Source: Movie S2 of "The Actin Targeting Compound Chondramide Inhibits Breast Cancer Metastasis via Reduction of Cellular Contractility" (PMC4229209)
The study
The authors test what chondramide, an actin-binding compound from a myxobacterium that induces actin polymerization in vitro, does to invasive breast cancer cells, in culture and in mice.

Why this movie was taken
It is one of a pair comparing an untreated cell with a treated one. From the caption and file order, this should be the MDA-MB-231 human breast cancer cell pretreated for 24 h with 100 nM chondramide; the frames carry no label, so the treatment is not certain. The cell (red, labelled; the label is not specified) is embedded in 3D matrigel containing 1 µm fluorescent beads (green), which serve as markers of matrix displacement. Single panel, cell at the centre. Each frame is a maximum projection of three optical slices 2 µm apart around the cell's equatorial plane, so movement in depth is not seen. Images every 15 min over about 4 h; 16 frames. No clock or scale bar; from the stated analysis settings, the 300-pixel field is about 197 µm wide.

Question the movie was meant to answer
Do the beads around the cell move during the recording, and if so, in which direction and how far?

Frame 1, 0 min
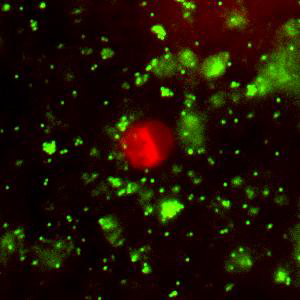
A breast cancer cell in matrigel, a gel rich in laminin and collagen IV, deforms its surroundings by coupling contractile actomyosin to the matrix through integrin adhesions. Actin polymerization pushes out protrusions, while myosin II, regulated in part by Rho and ROCK, pulls on actin filaments and transmits tension to the gel. Beads trapped in that gel should shift toward a cell that pulls and away from one that pushes. Chondramide drives actin to polymerize in vitro, so a pretreated cell might lose the filament turnover that cycles of contraction and adhesion require; bead motion tests whether it can still strain the matrix.

At this moment the cell is rounded, about 33 µm across by the stated scale, and extends no visible protrusion or invasive arm in this slab. Its label is split by a nearly straight boundary into a bright and a dimmer region, possibly an excluded compartment, a large nucleus or two apposed cells; the unspecified label cannot decide. Single beads and clusters lie against one flank and within several micrometres elsewhere, close enough to report local strain. Roundness does not prove low force, and one frame shows no displacement, so this is the reference position.

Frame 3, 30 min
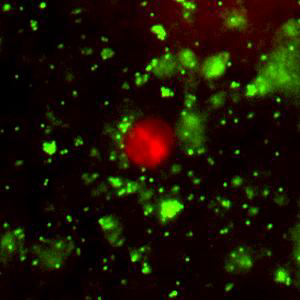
The cell strains the gel weakly and only very locally while its interior reorganises. Beads and a small cluster on the flank opposite the diffuse bead mass move about 1–1.5 µm toward the cell as the adjacent cell edge draws inward. A bead near the lower margin slides about 2 µm, mostly along the surface. Most of this shift occurs in the first 15 min. More distant beads, and the marker beads on the opposite side, barely move, so stage drift is an unlikely cause. Myosin tension passed through adhesions on one side could produce this pattern, but gel closing in behind a passively retreating edge would look similar.

The cell stays round and sends out no visible protrusion. Its internal bright–dim boundary has tilted, and the bright region is now a diagonal band between dimmer areas. The cell is probably rolling, or its contents are shifting through the slab. This makes a fixed border between two cells less likely, but does not exclude it.

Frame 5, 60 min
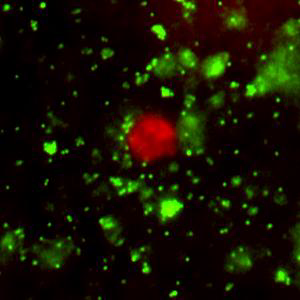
The cell is now probably pulling on the gel while its body also moves: it shifts about 2.5–3.5 µm upward and about 2.5 µm toward the diffuse bead mass, mostly by 45 min. The bead just beneath it rises about 3.5 µm over both 15 min steps, keeping pace with the retreating lower margin. Beads a little farther below follow by 1–2.5 µm, and those on the bead-rich left flank move inward by 1.5–2.5 µm. On the side it approaches, beads at the near face of the mass barely move, so most of the convergence lies behind the moving body, and gel following a retreating edge remains possible.

Beads below and beyond the mass do drift about 0.5–1 µm toward the cell while remote beads stay nearly fixed. These opposing motions, fading with distance, argue against drift and favour actomyosin tension carried through adhesions. The cell's lower right edge flattens and indents slightly. The bright interior region swings further round and spreads, which fits continued rolling. No invasive protrusion appears: matrix strain continues without visible invasion.

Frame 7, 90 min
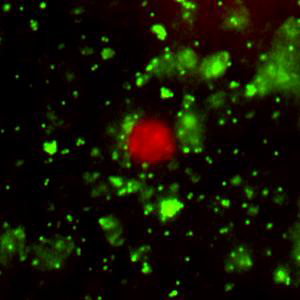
The cell now draws in the gel mainly on the flank with the diffuse bead mass, so the site of strongest strain has switched. Marker beads along the near face of that mass move about 2.5–3.5 µm toward the cell. The beads at its lower end shift about 2 µm inward and upward, mostly after 75 min. The facing cell edge itself backs off by about 1–2 µm, mostly after 75 min, so the gap narrows only slightly. A near-face bead starts inward by 75 min, before the edge has clearly retreated, which fits active pulling; in the second step bead and edge move together, and gel following the edge could do the same. Beads only slightly farther out barely move.

The opposite flank adds only about 1–1.5 µm at its upper end, and the bead beneath the cell stops rising, so tension there has probably levelled off. The cell's upper edge withdraws by 3–4 µm, reversing its earlier upward shift, and its profile in this slab loses about a tenth of its area, by contraction or by movement in depth. The cluster above stays put, suggesting little force transfer there. The internal bright–dim boundary fades to a nearly even signal, further weakening the two-cell reading. The cell remains round, without visible protrusions.

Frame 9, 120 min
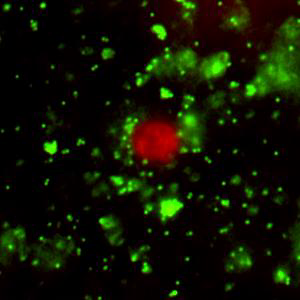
The cell resumes drawing gel in from several sides while shifting toward the diffuse bead mass. It moves about 3 µm in that direction, mostly after 105 min, and closes the gap so that its edge meets the near face of the mass. Beads there are not pushed away: those at the face hold within about 1 µm, and those at the lower end still come 1–1.5 µm toward the cell, which fits a pull toward an anchored front better than outward pushing.

Behind the cell, beads follow by about 1–2.5 µm, most of them less than the trailing edge itself, so the gel there is probably partly coupled to the cell or relaxing into vacated space. The bead beneath rises again by about 2–2.5 µm, so the earlier levelling-off was only a pause. Beads at the upper end of the trailing flank drop by only about 1 µm, with one at the cell's rim dropping about 2 µm. Remote beads stay nearly fixed. The cell remains round, and no invasive arm is visible.

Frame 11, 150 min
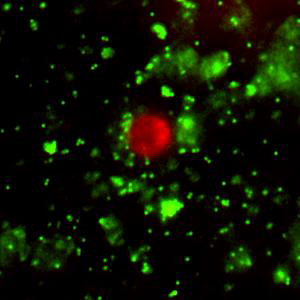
The cell now reverses its shift, backing about 3–4 µm away from the diffuse bead mass and rising by a similar amount, first upward and then, after 135 min, sideways. The gel stops converging evenly. Beads on the upper part of the flank it backs into move out and up by 2–4 µm, most at the rim of the cell, while those beneath and above it shift about 1–1.5 µm away. Outward motion fits the cell body pressing on the gel on that flank, and released tension elsewhere.

Behind the cell a gap reopens, yet the upper part of the mass follows inward by about 2 µm, so some coupling or suction persists. A bead on its near face meanwhile slides about 3.5 µm down, mostly by 135 min, opposite to the rising cell, so gel is probably displaced past it rather than dragged along. The easy separation weakens my earlier reading of a firmly anchored front. The cell looks narrower, and a bright crescent reappears in its interior, facing the mass; both fit rolling through the slab, although real shrinkage is possible. Remote beads hardly move, and no invasive arm appears: the cell probably shuffles within its pocket.

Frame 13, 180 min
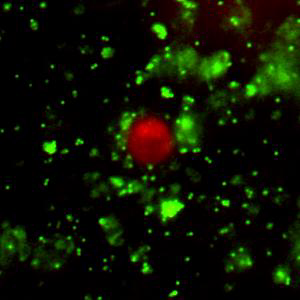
The cell now presses down into the gel beneath it, undoing most of its earlier rise. Its lower margin drops about 3.5–4 µm, the larger part after 165 min, and the bead just below is driven away by about as much. Beads a little deeper shift about 1.5 µm and the next only about 1 µm, so the push fades with distance, as in an elastic gel. Beads on the lower part of the left flank also move out by about 2 µm, and those at the lower end of the diffuse mass by about 1 µm. Meanwhile beads near the withdrawing upper edge come inward by 2.5–3.5 µm, fitting coupling to the cell or gel filling vacated space.

The cell's profile widens back toward its starting size, which weakens real shrinkage at 150 min and favours movement through the slab or reversible volume change. Its bright crescent swings from the side to the top, probably by rolling. Still rounded and without an invasive arm, the cell strains the gel reversibly rather than pulling steadily.

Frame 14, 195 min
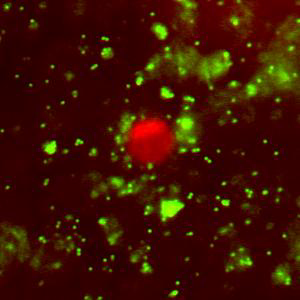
The cell largely pauses after its downward push, and the gel holds its new shape. The bead just beneath the cell stays within about 1 µm of its position, as does the cell's lower margin, so the displaced matrix does not spring back within 15 min. Either the cell body still holds it there or the gel has partly yielded. The upper edge withdraws by roughly 1 µm, and beads on the upper left flank drop by about as much, while those at the lower end of the diffuse mass move no more than about 0.5 µm inward. These shifts are too small to establish a new pull.

The bright cap stays at the top, so any rolling has slowed. About a fifth of the remote beads fade and a similar share brighten together without moving sideways, which means the imaged depth has shifted, so the sharper look of the cap may not be a cell change. No earlier step shows a comparable change in the gel, so the earlier rolling and narrowing are not explained by refocusing alone, though the cell itself may move in depth. The rise in label signal spans the whole field and therefore is not a cell response. No invasive arm forms.

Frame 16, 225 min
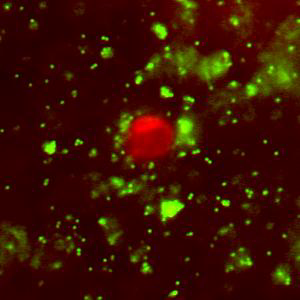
The cell rises slightly and pushes the gel above it. Its upper edge moves up about 1–2 µm, mostly by 210 min, and its lower margin lifts by about 1–2 µm, mostly after that, as the left edge spreads outward by about 1.5 µm. Beads at its upper rim move away by 1.5–3 µm, and some on the left flank by about 1 µm, while the cluster higher up stays put, so the strain is local. The bead beneath ends within about 0.5 µm of its 195 min position although the margin has lifted. That fits gel that has partly yielded or relaxes slowly, and weak coupling there, unlike at 60 min.

Beads at the lower end of the diffuse mass slide down 1–2.5 µm, against the cell's motion, so drag by its surface is unlikely unless the cell is rolling; gel displaced around it, or movement in depth, is possible. The bright cap stays on top, giving no support to fast rolling.

As the recording ends, the cell is still round and strains nearby matrix by micrometres, with changing direction and no sustained pull. The other cell of the pair holds a much deeper inward pull on its gel to the end, so weak, unsteady traction fits this being the chondramide-treated cell, with one cell per condition.

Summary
A cell embedded in matrigel can pull on the gel through actomyosin and integrin adhesions, or push on it by moving its body, and the beads report the resulting strain. Over the first 2 h, the gel converges on this round cancer cell from the left, below and right. The site of strongest strain changes: one flank by 30 min, mainly the left and below by 60 min as the cell shifts up and toward the diffuse bead mass, and that mass itself by 90 min. At 120 min the cell meets the mass. By 150 min it has backed away and pushes the upper left gel outward; by 180 min it has moved down, driving the bead beneath it away. It pauses at 195 min and rises slightly by 225 min. Weak contraction probably dominates early, with the cell shuffling within its pocket later. Rolling or movement in depth could explain the changing interior; the imaged depth itself changes clearly only at 195 min. No invasive arm appears in the imaged slab, so matrix strain and visible invasion are separate here.

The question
The beads do move. Between 0 and 120 min nearby beads move mostly inward: about 4–5 µm on the left flank, 6 µm beneath and 2–4.5 µm at the lower end of the right mass. The pull fades steeply, to a median of about 0.9 µm at 35–50 µm from the cell centre and 0.4 µm at 50–80 µm. At 150 and 180 min several flanks show outward motion of 1–4 µm, and by 180 min the median inward shift at 35–50 µm is only about 0.2 µm. By 225 min the left flank keeps from almost none to about 2 µm of inward displacement, more at its lower part, and the bead beneath about 3.5 µm upward, with some sideways slip; right-hand beads remain 2–6 µm nearer.

The other cell of the pair behaves differently: its gel converges from all sides, by about 5 µm at 35–50 µm and 2.6 µm at 50–80 µm by 120 min, and the pull is held to the end. This movie therefore shows weaker, shorter-ranged and largely reversible strain, which matches the caption's description of the chondramide-treated cell. The treatment is still inferred, with one cell per condition, and in-plane beads cannot fully separate force from cell movement.

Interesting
1. Gel recovery is uneven. Beads 40–60 µm to the left shift inward by about 1 µm by 120 min, refining my "remote beads nearly fixed", then return near their starting positions by 225 min; those beside the right mass stay about 1.2 µm inward. The gel may recoil elastically on one side while yielding, or remaining under tension, on the other. Moderate confidence. In collagen, beads around MDA-MB-231 cells are compared with their positions after cytochalasin D abolishes force (PMC3316584); the same relaxation here, tracked in 3D, would test it.

2. The bright–dim partition is sharp at 0 min, nearly lost at 120 min and a cap by 180 min. The cell may rotate, as has been described for developing mammary acini (PMC4686989), or redistribute its contents. Low to moderate confidence; nuclear and membrane markers in full volumes would decide.

3. The cell is about 33 µm across at the stated scale, large beside MDA-MB-231 cells of about 13–22 µm in microfluidic work (PMC10786721). The other cell of the pair measures about the same, so a drug-induced enlargement is an unlikely explanation. The 1 µm beads also appear about 2.5 µm wide, and close neighbours commonly lie about 2–2.5 µm apart. Blur and limited resolution could cause this, but the scale may be up to about twofold too large, in which case every distance here shrinks with it while directions and comparisons stand. Low confidence; a calibrated scale bar would settle it.

